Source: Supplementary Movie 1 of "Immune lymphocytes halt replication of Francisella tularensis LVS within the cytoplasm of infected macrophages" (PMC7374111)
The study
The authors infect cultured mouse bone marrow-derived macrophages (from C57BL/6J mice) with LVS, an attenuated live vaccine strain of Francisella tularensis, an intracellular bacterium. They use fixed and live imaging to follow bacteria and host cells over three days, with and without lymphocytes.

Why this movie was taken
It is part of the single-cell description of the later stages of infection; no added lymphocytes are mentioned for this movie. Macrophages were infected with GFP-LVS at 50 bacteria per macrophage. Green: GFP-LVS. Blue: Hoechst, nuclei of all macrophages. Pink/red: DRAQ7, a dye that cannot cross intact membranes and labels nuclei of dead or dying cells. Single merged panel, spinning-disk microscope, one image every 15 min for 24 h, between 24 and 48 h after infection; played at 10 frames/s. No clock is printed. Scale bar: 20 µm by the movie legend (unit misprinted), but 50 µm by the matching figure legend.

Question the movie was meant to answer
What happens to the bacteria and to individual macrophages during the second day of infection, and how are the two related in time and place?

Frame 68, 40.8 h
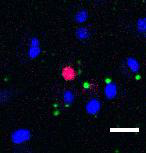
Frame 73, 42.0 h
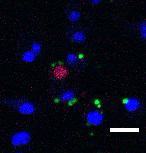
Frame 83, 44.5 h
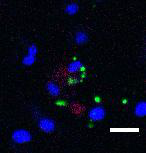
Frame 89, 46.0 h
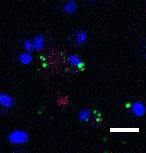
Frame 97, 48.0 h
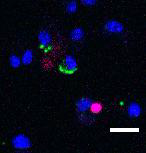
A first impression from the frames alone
A parked bacterial clump breaks up around the nucleus shortly before its carrier rounds and dies. Seen: in the sampled images from 42.0 to 44.5 h the main GFP-LVS clump of this cell stays in nearly one place about 10 µm from the nucleus (20 µm bar), with only minor extra spots. At 45.2-45.8 h the clump lies against the nucleus and several spots flank it. The cell changes abruptly at 46.0 h, and a DRAQ7-positive nucleus, very probably the same cell, is present by 47.8 h. The right carrier's clump never opens, and that cell stays DRAQ7-negative. Known: Francisella escapes its phagosome and multiplies in the cytosol. Inference: a compact clump may be bacteria held in a phagosome or in corpse debris, and its opening may mark cytosolic access, with lysis about two hours later. This would explain why carriers live for hours and then fail suddenly. It is one cell, and its identity after 46 h is likely rather than certain.

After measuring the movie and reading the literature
Bacteria shift position before an infected macrophage dies
In one macrophage, bacterial spots briefly lay on both sides of the nucleus about 2.5 hours before a nucleus that is probably the same cell's took up a death dye, but the original clump did not clearly break up, four other dying infected cells did not repeat the pattern, and nothing shows escape from a vacuole.

Untested first: no vacuole marker, no membrane outline, one cell. The proposal that a clump opens, bacteria reach the cytosol and lysis follows cannot be tested here. The comparison that could be made, with four other dying infected cells, did not repeat it: 1 of 5.

Part of the description holds for that one cell. The lower carrier's main clump lies 9-17 px from the nucleus at frames 72-84 and 7-9 px at 85-88. At 86-87 GFP lies on both sides of the nucleus, and one-sidedness falls to 0.12-0.19, lower than in the 14 preceding frames. At 89 the nucleus becomes small and displaced and the spots regroup on one side. A DRAQ7-positive nucleus appears at 96, 1.75 h after that change and 2.5 h after the two-sided phase began. The right carrier keeps one clump and stays negative.

The clump itself is not seen to open. It keeps its size at 86-87 while satellites opposite it brighten, and satellites were present in 9 of 14 earlier frames, including four spots at 79 with no consequence then. GFP rises and falls within three frames, so focus or rotation probably contributes. Scattered bacteria also accompany long survival.

Other deaths differ. The left carrier's scattered spots consolidate into two, and dye follows in under an hour. Movie 2's ring collapses into aggregates 1.5 h before clear dye. Movie 3's cell rounds and blebs for about 10 h first. Regrouping of some kind precedes dye in all five, but in different forms and with no fixed lag, and living carriers rearrange too, so it is not a predictor. For the lower carrier I favour terminal shape change moving the bacteria passively, at about 55%; this is inferred.

The paper reports pre-rupture aggregation and blebbing, and its fixed cells show mostly cytosolic LVS. Bacteria acquired from other macrophages pass through vacuoles but escape on ordinary timing, which fits poorly with a clump carried for hours.

One overlooked detail: at 89-93 spots stay in place while a faintly tagged, dye-negative nucleus moves up to 35 px away. Bacteria may have been left behind before death. Against this, nuclear steps are large, a second nucleus appears at 91, the haze is no stronger than controls, and the left carrier shows nothing similar. I give it 15%. Overall: an ordinary kind of event in one cell, with an unsupported mechanism.

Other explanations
(1) Clump opening = escape from a phagosome or corpse vacuole, which triggers lysis (first reader). About 5%. For: bacteria acquired from other cells enter EEA1+/LAMP1+ vacuoles. Against: no vacuole marker; clump not seen to open; separate satellites hours earlier; a clump near this cell since about frame 60, while LVS begins to escape in 1-2 h and post-transfer escape follows similar kinetics; over 90% of single LVS cytosolic at 24-72 h. The nearest comparator goes the other way: the left carrier's spots consolidate, 5 spots at 57 to 2 at 60-62, before dye. Dispersion does not predict death: the primary has 3 or more spots in 34 of 50 frames before death (tracking unreliable after about 31), and the upper carrier has several spots at 80-87 and is not DRAQ7-positive by 97.
(2) Focus change or rotation brings satellites into view. About 20% as main cause of frames 86-88. For: GFP 115 to 76 to 51 within three frames. Against: does not explain the lasting separation after 89.
(3) The dying cell is another macrophage. About 15-20%. For: large steps, extra nucleus at 91, faint blue under the packet. Against: green tag; the blue (20-28) is within the control range (18 ± 6, maximum 38).
(4) New bacteria taken up from outside: few per cent, not excluded.

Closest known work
PMC7374111 (source, opened), the nearest: bacteria regroup shortly before membrane failure and bleb packaging is raised. Differs: a heavily loaded primary cell in Movie 2. Left as new: one additional, lightly loaded secondary carrier with a short two-sided phase.
PMC6499538 (opened). Same: acquired F. tularensis, often several per vacuole, then T6SS-dependent escape. Differs: live donors; passages read do not link escape to recipient death; several bacteria per vacuole did not substantially alter escape kinetics.
PMC4786427 (passages opened). Same: live imaging of LVS passing between macrophages. Differs: donor and recipient typically stay motile, suggesting viability.
PMC5319838 (passages opened). Same: macrophages that take up bacterial clumps die; DRAQ7 imaging; serial killing. Differs: M. tuberculosis; aggregate uptake, not opening, is the lethal step.
PMC2775408 (abstract only). Same: escape correlates with Fas-mediated death in Francisella infection. Differs: no single-cell timing in the abstract.

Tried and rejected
Went against my reading: no constant lag between regrouping and dye (under 1 h to about 10 h); the left carrier did not leave a distant packet, its two spots staying beside the nucleus; haze under the left-behind spots is 20-28 against controls 18 ± 6, maximum 38, n = 72, so no evidence of a fragment; nuclear steps after 89 are unusually large; GFP changes too fast for growth.
Technical: no duplicate or spliced frames at 84-97. First script failed on import. First right-carrier track locked onto the scale bar, redone masked; one missed detection, frame 82, where the clump is visible farther away. Frame 95 values in a check come from the scale bar. Backward tracking of the lower carrier before 72 and of the left carrier before about 57 is unreliable. Movie 3's 59 pink pixels at frame 97 are beside another cell in the frame 100 still. Searches found no direct report of clump opening before death; this covers only open titles and abstracts.

